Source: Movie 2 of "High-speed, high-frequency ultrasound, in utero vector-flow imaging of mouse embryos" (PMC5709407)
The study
The authors apply plane-wave ultrasound (18-MHz linear array) and multi-angle vector-flow processing to living E16.5 Swiss Webster mouse embryos inside the anaesthetised mother, to map the direction and speed of blood flow.

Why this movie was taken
It is the vector-flow analysis of one acquisition in an image plane containing the embryonic liver and umbilical cord; neither is labelled in the frames. No treatment or dye is used. Top: greyscale B-mode ultrasound with arrows overlaid; arrows point along the estimated flow, and their length and colour scale with speed (green low, red high; 0 to 4 cm/s). Bottom: Doppler spectrogram (frequency in Hz, -1000 to 1000) from a region of the liver; the yellow line marks the time of the displayed frame. Scale bars 2 mm (image) and 100 ms (spectrogram). Plane waves were sent at 10 kHz with 5 angles, an effective 2 kHz; the acquisition lasted 515 ms, just over one cardiac cycle. Playback is much slower than real time.

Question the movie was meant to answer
Where, in what direction and how fast does blood move in this plane, and does this change over the cardiac cycle?

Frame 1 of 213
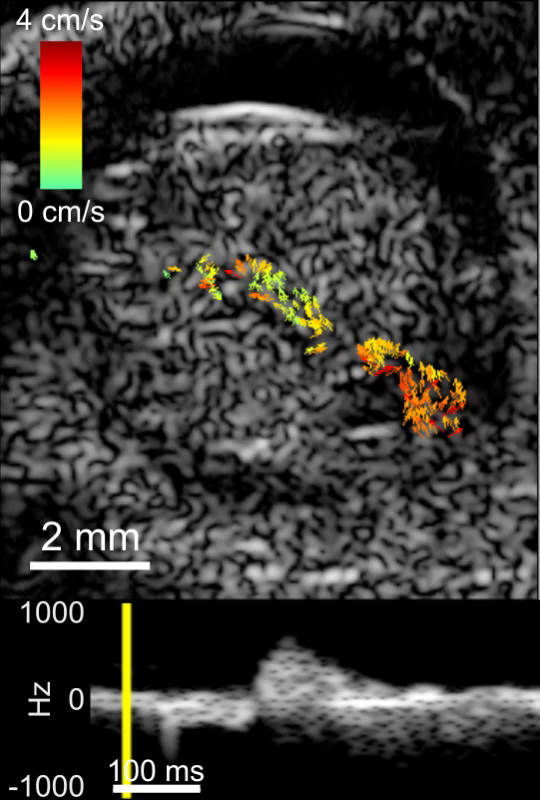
This E16.5 embryo depends on its placenta for gas exchange, so its heart must perfuse both the body and the cord. From other work, a single umbilical artery supplies the mouse placenta with pulsatile flow (PMC4227466). The umbilical vein returns oxygenated blood more steadily to the liver, where some perfuses the sinusoids and some bypasses them through the ductus venosus toward the heart. The liver is also the main blood-forming organ at this stage. Moving red cells supply the Doppler signal, and the experiment asks how their speed and direction vary through one heartbeat.

At this moment the sampled liver region is quiet, probably in diastole: its Doppler shifts lie close to zero or slightly negative, and the single large positive pulse begins about 150 ms later. Yet blood is already moving at about 1–2 cm/s along a slender oblique vessel and mostly 2–3 cm/s in a broader, deeper one. Colour-flow Doppler of the same acquisition shows both carrying blood toward the probe, in line with each other, until the slender vessel arches over at its far end. Flow between pulses, running from the cord side into the liver region, favours the umbilical vein, though the vessels are unlabelled. The gap between them may be a vessel leaving the plane or flow too slow to detect, so it need not mean stasis.

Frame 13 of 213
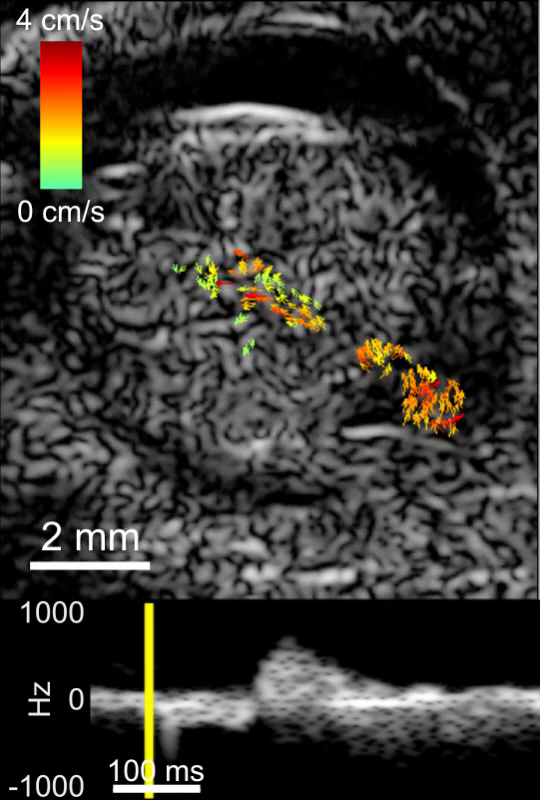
The embryo stays in the low-flow phase before the large pulse, now about 125 ms away, and the sampled liver region still shows only near-zero to slightly negative shifts. Only about 26 ms have passed. The broad, deeper vessel keeps carrying blood toward the liver at mostly 2–3 cm/s, and that steadiness between pulses is what a placental return such as the umbilical vein would give. An umbilical artery should carry blood the other way, out to the placenta.

The slender oblique vessel changes modestly: along its deeper edge, a stretch that was about 1–2 cm/s gradually reads 2–3 cm/s or more, while the rest stays slow. Blood there may be accelerating locally, but the speckle of the surrounding tissue also shifts, so vessel movement or estimation error could contribute. The sampled liver next shows a brief negative spike, about 20 ms ahead. It could reflect atrial contraction transmitted back into veins, or simply tissue motion.

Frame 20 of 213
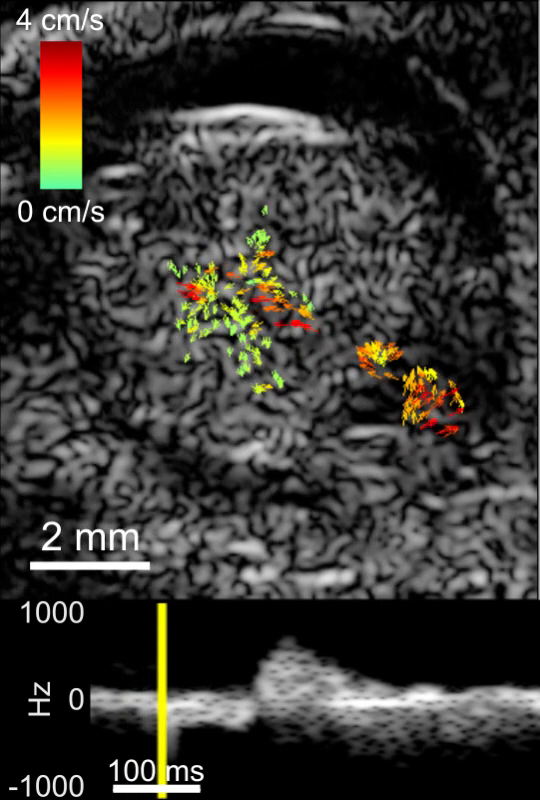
The liver region is entering the brief negative Doppler deflection, about 105 ms before the large pulse, and detected motion spreads well beyond the slender vessel. Over roughly 15 ms, slow vectors of about 1–1.5 cm/s progressively fill the tissue to its deeper side, and a small patch at its far end reaches 3–4 cm/s. Blood cannot have opened new channels this quickly. Either existing hepatic branches briefly exceeded the detection threshold, or the tissue itself moved.

I favour a substantial tissue-motion contribution: the slow vectors are scattered rather than confined to a tube, and speckle across the embryo shifts too, including the bright reflector beside the deep vessel. A heartbeat, embryonic movement or maternal breathing could cause this. Atrial contraction sending a pressure wave into the hepatic veins remains possible.

The deep vessel also becomes less uniform, with its deeper margin now reading 3–4 cm/s and vectors thinning elsewhere, which weakens my earlier argument from steadiness for the umbilical vein.

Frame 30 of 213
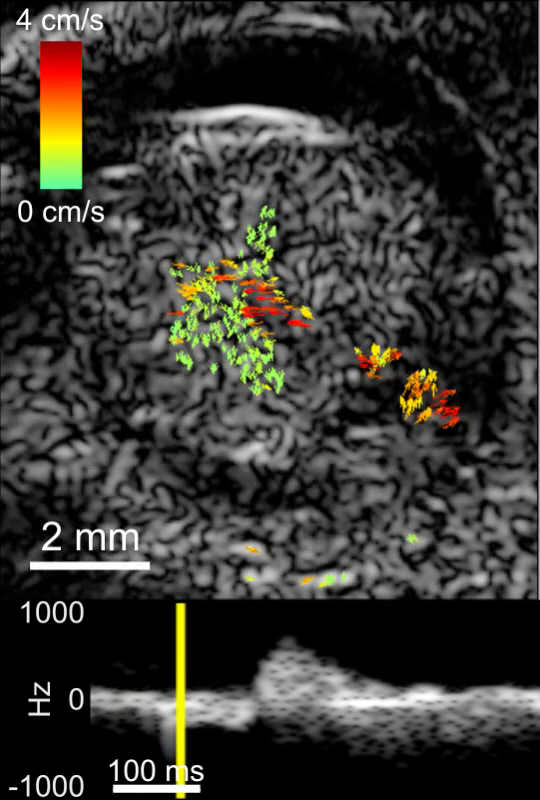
The sampled liver region comes to the end of its brief negative deflection, about 85 ms before the large pulse, yet slow motion in the tissue beside the slender vessel does not fade with it. Over roughly 20 ms those vectors fill in and settle at about 1 cm/s. The Doppler band ahead also stays slightly negative, so hepatic branches may hold a slow flow until the pulse, although the sampled site isn't marked.

Faster movement becomes concentrated in a short strand at 3–4 cm/s, while the patch at the slender vessel's far end slows to about 2–3 cm/s. Opposite changes so close together suggest local redistribution, or vessels shifting through the plane, rather than one uniform acceleration.

Vectors also appear one after another on bright reflectors several millimetres deeper. These are probably solid interfaces, not blood, which strengthens the case for tissue motion. The deep vessel still carries about 2–4 cm/s, fastest at its deeper margin.

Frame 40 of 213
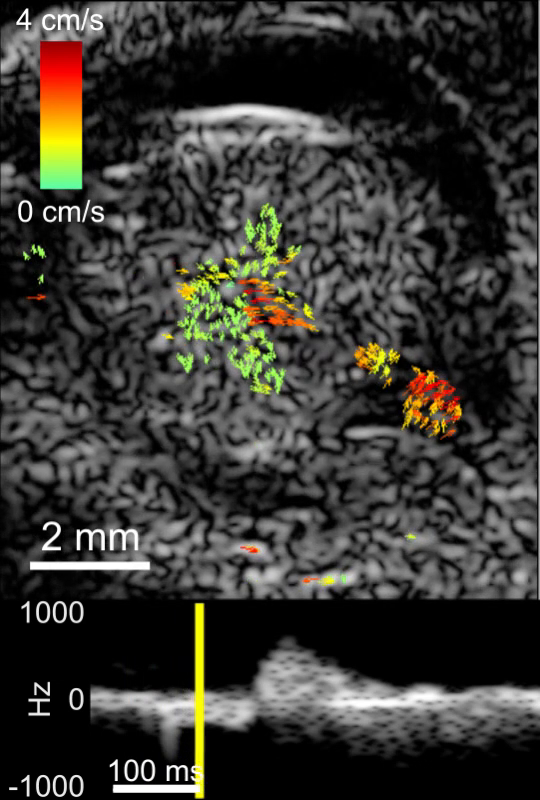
Slow flow persists in the sampled organ's surroundings about 65 ms before the large pulse, well after the brief negative deflection ended, while the liver trace itself stays steady and slightly negative. That persistence favours blood moving through existing hepatic branches: tissue sliding at 1 cm/s would travel about 0.2 mm in these 21 ms, yet the embryo's main bright interfaces hardly shift. I therefore gave tissue motion too much weight earlier. The deep reflectors likewise stay put while their vectors rise to 3–4 cm/s, so those speeds are probably estimation errors, not evidence of bulk movement.

The fast strand beside the slow branches eases slightly, toward 3 cm/s. Meanwhile the deep vessel's detected flow fills a rounder lumen, nearly 1 mm across, and its fastest blood is no longer confined to the deeper margin. The small neighbouring patch slows to roughly 2–3 cm/s. Blood may be redistributing between these vessels, or a slight plane shift may be exposing more lumen. Continued strong flow before the pulse remains compatible with umbilical venous return, but doesn't prove it.

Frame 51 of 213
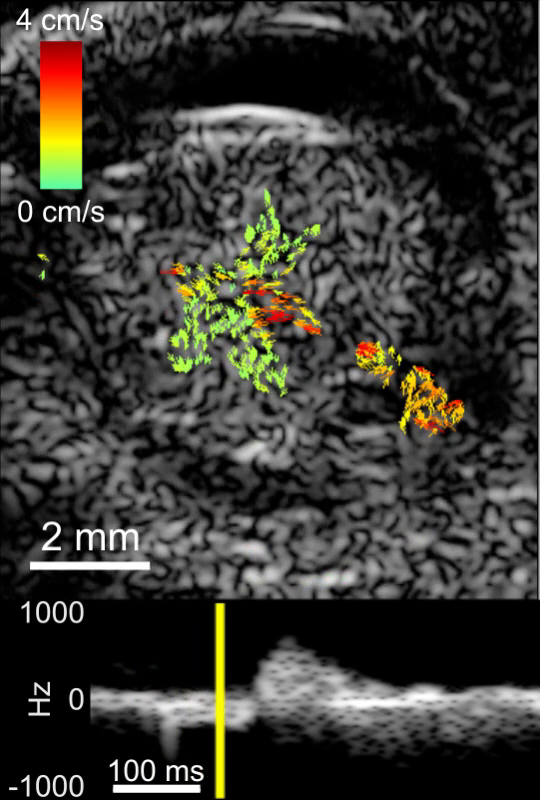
Blood continues through what are probably hepatic branches until at least 40 ms before the large pulse. Slow flow, near 1 cm/s, now forms clearer arms diverging from a shared region, with the superficial arms slightly extended. Such branching suits a portal or hepatic venous tree better than sliding tissue, and the liver trace stays weakly negative. By contrast, vectors on the deep reflectors vanish while the reflectors remain, supporting their reading as estimation errors.

The two neighbouring vessels outside this tree change in opposite directions over about 24 ms. Blood in the deep vessel slows from mostly 3–4 to about 2–3 cm/s, leaving faster patches at its margin, while the smaller patch rises to 3–4 cm/s at its near end. The fast strand also regains nearly 4 cm/s at its core. If the pair belongs to the cord, it may be the umbilical artery and vein, each with its own pressure wave; vessels shifting through the plane could also produce this. The deep vessel's slowing weakens the case for steady umbilical venous return.

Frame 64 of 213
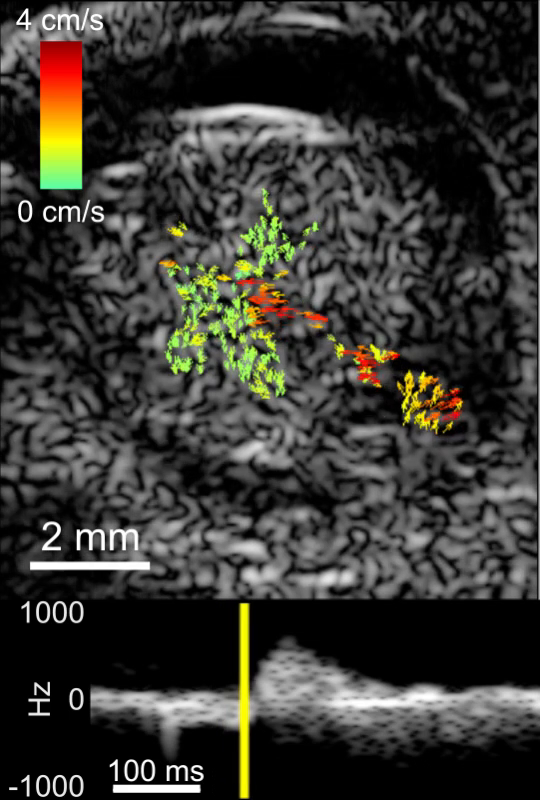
The embryo is now within about 15 ms of the large pulse, and faster flow emerges first outside the hepatic branches. Blood in the small vessel beside the deep one slows briefly, then reaches 3–4 cm/s over a longer stretch. The fast strand first shortens, then reaches back toward it, and a few vectors appear in the gap between them. The two may therefore be segments of one vessel running into the liver region, such as an umbilical vessel entering the abdomen, so my separate artery-and-vein reading of the deeper pair is less secure. The gap was probably undetected flow or an out-of-plane segment.

Blood in the deep vessel slows further, mostly to about 2 cm/s, but stays at 3–4 cm/s along its far margin. An early pressure wave could accelerate one segment before another, though slight vessel movement could too. The hepatic branches hold near 1 cm/s and the liver trace remains weakly negative, so the pulse has not yet registered there.

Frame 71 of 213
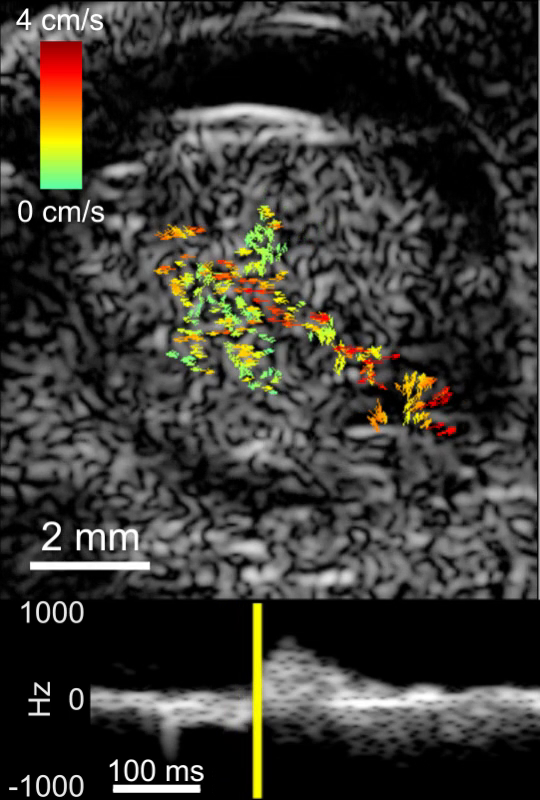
The heartbeat's large pulse is now just reaching the sampled liver, and flow in the probable hepatic branches reorganises with it. Over about 15 ms, the even flow near 1 cm/s breaks up. From roughly halfway, many vectors turn more transverse to the beam and read 2–3 cm/s, and the arms then thin. The Doppler trace is crossing from weakly negative to positive, so the beam-directed component probably passes near zero as blood changes direction. The transverse estimate is less reliable there, so some of the apparent acceleration may be error.

The pulse ahead also contains negative shifts, so the sample probably mixes vessels; I can't say which one reverses, or that the pulse is purely arterial.

Outside these branches, vectors fill most of the gap between the fast strand and the small vessel, supporting one continuous vessel. The deep vessel rises to about 2–3 cm/s, reaching 4 at its far margin. A new patch beside it, against a bright reflector, could be another vessel or wall motion.

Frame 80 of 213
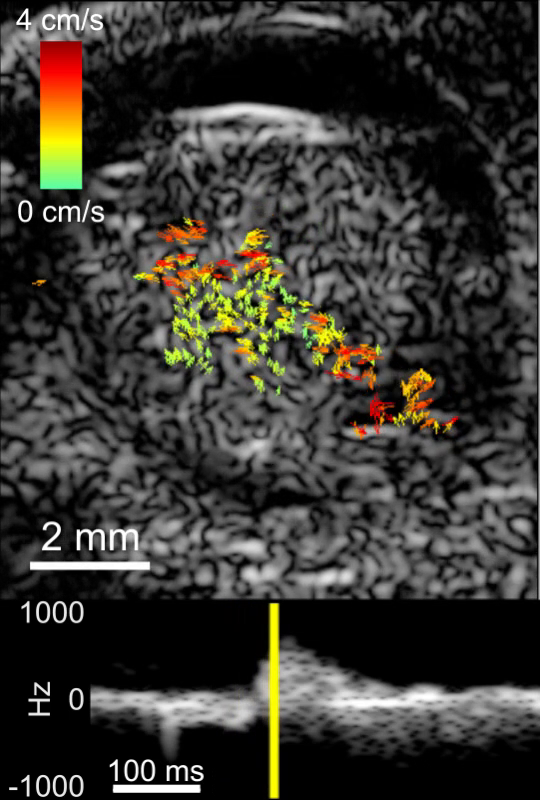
The pulse has now entered the sampled liver, and flow in the probable hepatic branches settles into a new pattern over about 18 ms. Positive shifts reach roughly 500–600 Hz, or 2–2.5 cm/s along the beam for an 18-MHz probe, and the peak is still about 15 ms away. In the central branches, many fast transverse vectors give way to steeper ones at about 1–1.5 cm/s. This supports both a reversal of the beam-directed flow and my suspicion that some transverse speeds near zero crossing were errors. The vectors probably reflect mean motion while the trace's edge shows the fastest cells, so the two speeds can differ. The superficial arms instead reach 3 cm/s or more and stay transverse, from sideways-running vessels or persisting error.

The patch beside the deep vessel accelerates toward 4 cm/s and briefly joins the small vessel before separating again. That favours blood in a connecting segment over wall motion. The deep vessel's fast far margin fades while its main lumen rises slightly, so the pulse doesn't act uniformly across the plane.

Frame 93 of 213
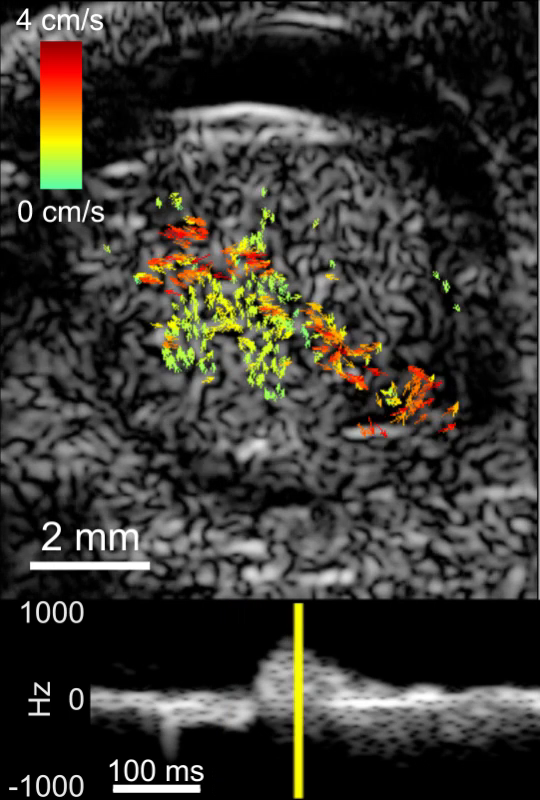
The sampled liver reaches the peak of its pulse and begins to decline over these 28 ms. Its fastest blood peaks near 700 Hz, about 3 cm/s along the beam, so this is probably the strongest push of one ventricular ejection. The trace climbs in about 30 ms and, ahead, falls over roughly 100 ms, a shape typical of arterial ejection, though the mixed sample could still include veins.

The probable hepatic branches keep their steep direction and rise modestly to about 1.5–2 cm/s. Their deeper arms fill out, likely because more blood exceeds the detection threshold. The superficial arms stay transverse at 3–4 cm/s through the peak, which favours real sideways-running vessels over brief estimation error.

The strand and small vessel now form an almost continuous channel, with much of it near 3 cm/s. The deep vessel quickens to about 3 cm/s across its lumen around the liver's peak, so one heartbeat probably drives both. The patch beside it slows and breaks up, making my connecting-segment reading less secure.

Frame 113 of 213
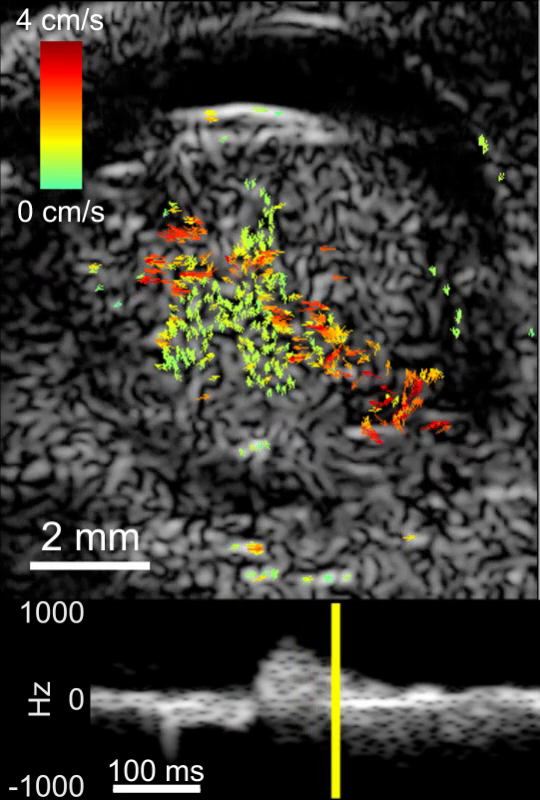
The sampled liver is past its peak and its flow is falling through the later part of the beat. Over about 43 ms its fastest positive shifts drop from roughly 600 to 350 Hz, from 2.6 to 1.5 cm/s along the beam, presumably as ventricular ejection wanes. The probable hepatic branches slow gradually to about 1–1.5 cm/s without losing their pattern, while the superficial transverse arms stay near 3–4 cm/s.

The deep vessel doesn't follow the liver. Its detected flow first narrows to a compact stream near 3 cm/s, then broadens and reaches 3–4 cm/s as the neighbouring patch returns. A later pressure wave in a cord vessel could explain this, as could a small plane shift. The gap beside the strand reopens and only partly refills.

From midway, vectors appear on the embryo's surface and on the deep reflectors, which barely move. Strong near-zero Doppler power begins at about the same time, so slight tissue motion is probably leaking into the estimates, rather than tissue truly moving at the displayed speeds.

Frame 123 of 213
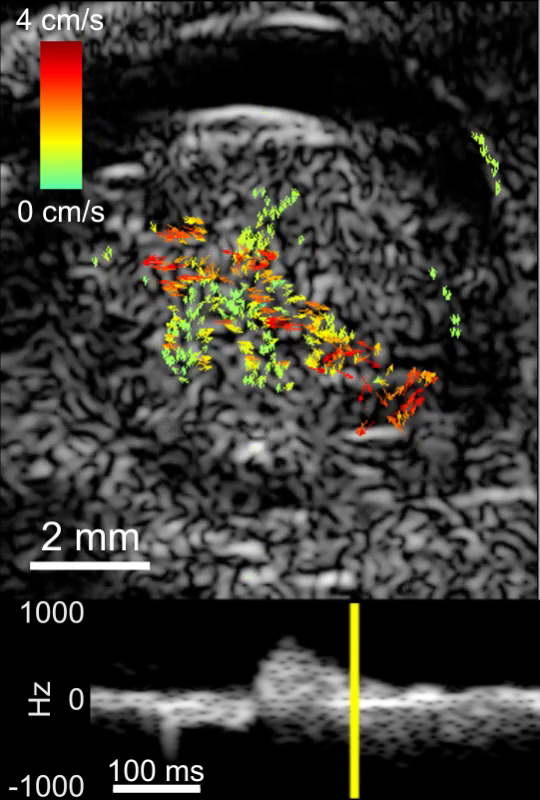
The sampled liver keeps decelerating as the pulse wanes: over about 21 ms its fastest positive shifts fall from roughly 350 to 250 Hz, near 1 cm/s along the beam. In the probable hepatic branches, the central deeper arm thins and breaks up, while more transverse vectors at 3–4 cm/s appear around the branches' shared region. A similar mixture appeared at pulse onset, so as beam-directed flow weakens, sideways estimates probably become more prominent and less reliable; I wouldn't read them as renewed acceleration.

Blood in the deep vessel still moves at 3–4 cm/s, but its stream narrows and the neighbouring patch disappears. This keeps it out of step with the liver, as a later cord pressure wave or a plane shift would.

Vectors on the deep reflectors and embryo's upper surface vanish while those on its flank lengthen, so any boundary motion is local. Strong near-zero Doppler power persists in the liver, weakening my earlier link between it and the reflector vectors; slow blood or vessel-wall motion could supply it instead.

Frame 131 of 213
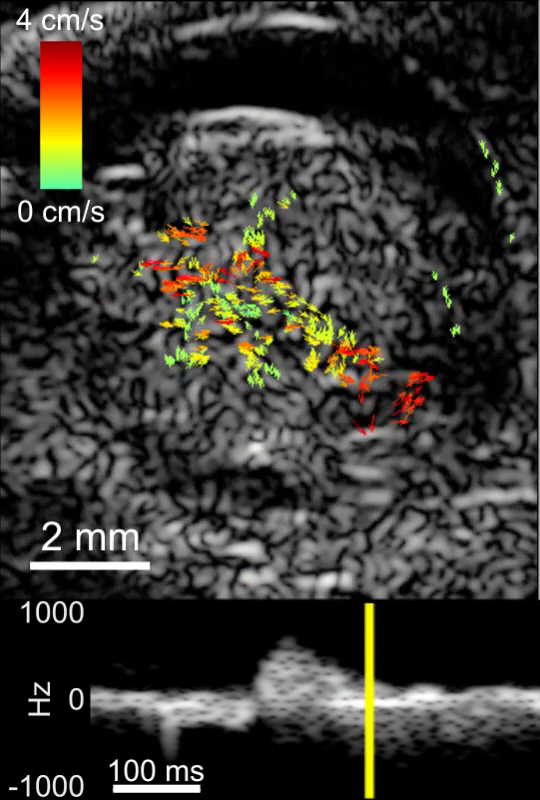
The liver's pulse is nearly spent. Over about 17 ms its fastest positive shifts ease only slightly, toward 200 Hz or just under 1 cm/s along the beam, while broad negative shifts persist. Blood is therefore moving both toward and away from the probe in the sample, and the beam-directed components probably nearly cancel. The probable hepatic branches fit this: their steep, slow vectors drop out progressively, the deeper arms break into islands, and more transverse estimates of 2–3 cm/s remain. I read this as fading beam-directed flow falling below detection, not as vessels emptying.

Blood in the deep vessel is reported even faster, near 4 cm/s, but within a smaller patch, and the end of the small vessel also stays at 3–4 cm/s. The bright reflector beside the deep vessel fades over the same interval while echoes just below it strengthen. Local tissue or wall movement through the plane is therefore a stronger explanation for the narrowing, and my later cord pressure wave is less secure.

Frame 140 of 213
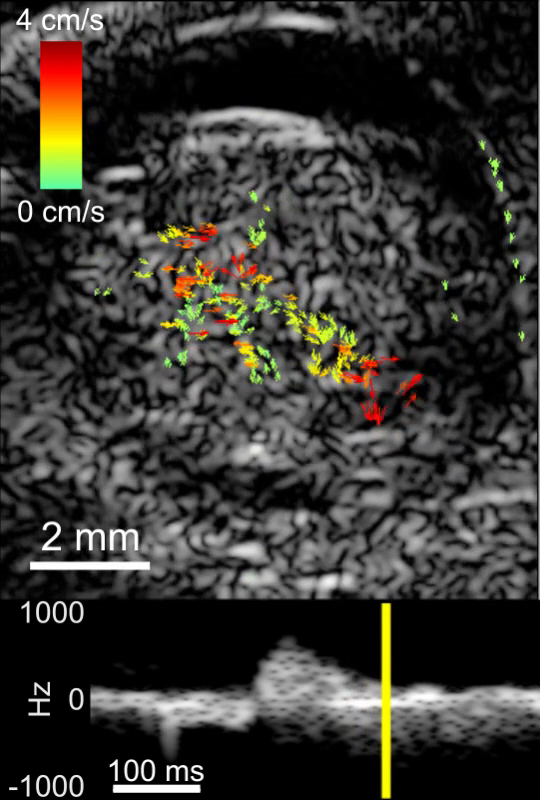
The liver has settled into its post-pulse phase. Over about 19 ms its fastest positive shifts stay just under 200 Hz while the broad negative shifts persist, so blood still moves both ways through the sample. The probable hepatic branches keep thinning, especially in their deeper arms. The strand stays near 2 cm/s, suggesting that flow here depends less on the pulse.

Flow in the deep vessel shrinks and briefly slows to about 2–3 cm/s, leaving only a few fast vectors. From midway, the neighbouring patch fills to nearly 4 cm/s, pointing steeply away from the probe while the deep vessel's blood heads toward it. These opposite directions fit a paired artery and vein in the cord, or two limbs of one curved vessel. Steep flow this fast approaches the Doppler aliasing limit, so its direction isn't certain. The adjacent reflector stays put, so the wall movement I favoured last time is less likely to explain this exchange.

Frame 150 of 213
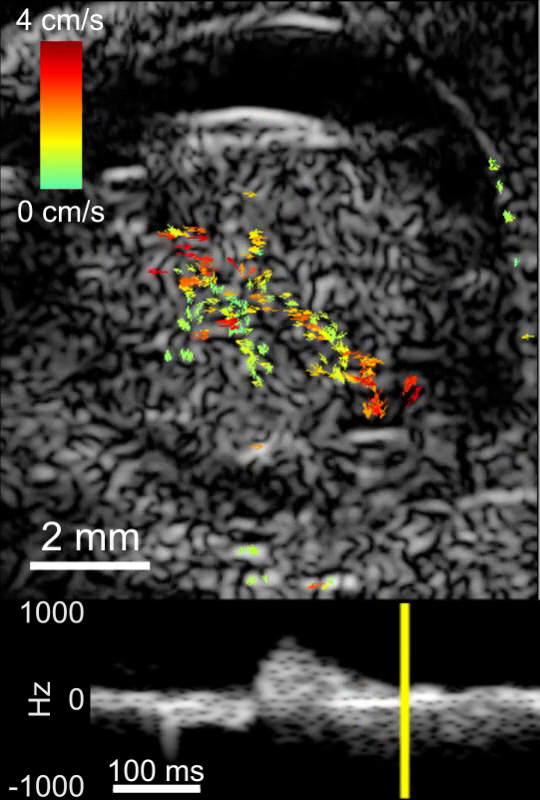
The embryo is now about 110 ms past its liver pulse peak, and blood still moves through most mapped vessels. In the sampled liver, positive shifts remain just under 200 Hz beside persistent negative ones over about 21 ms. The probable hepatic branches keep their outline, but their steep superficial arm rises from about 1 to 2 cm/s. The trace shows no new pulse, so this is probably local redistribution or slight vessel displacement.

Outside these branches, blood in the strand quickens patchily to 2–3 cm/s as its detected stream narrows. The small vessel and the patch slow from nearly 4 to about 3 cm/s and form one chain, strengthening my earlier connecting-segment reading. The deep vessel dwindles to a few vectors, then partly refills near 4 cm/s without a liver pulse.

Vectors return on the deep reflectors, while surrounding speckle rearranges and the flank surface becomes clearer. Slight tissue motion therefore probably contributes, and I can't treat that refilling as a separate cord pressure wave.

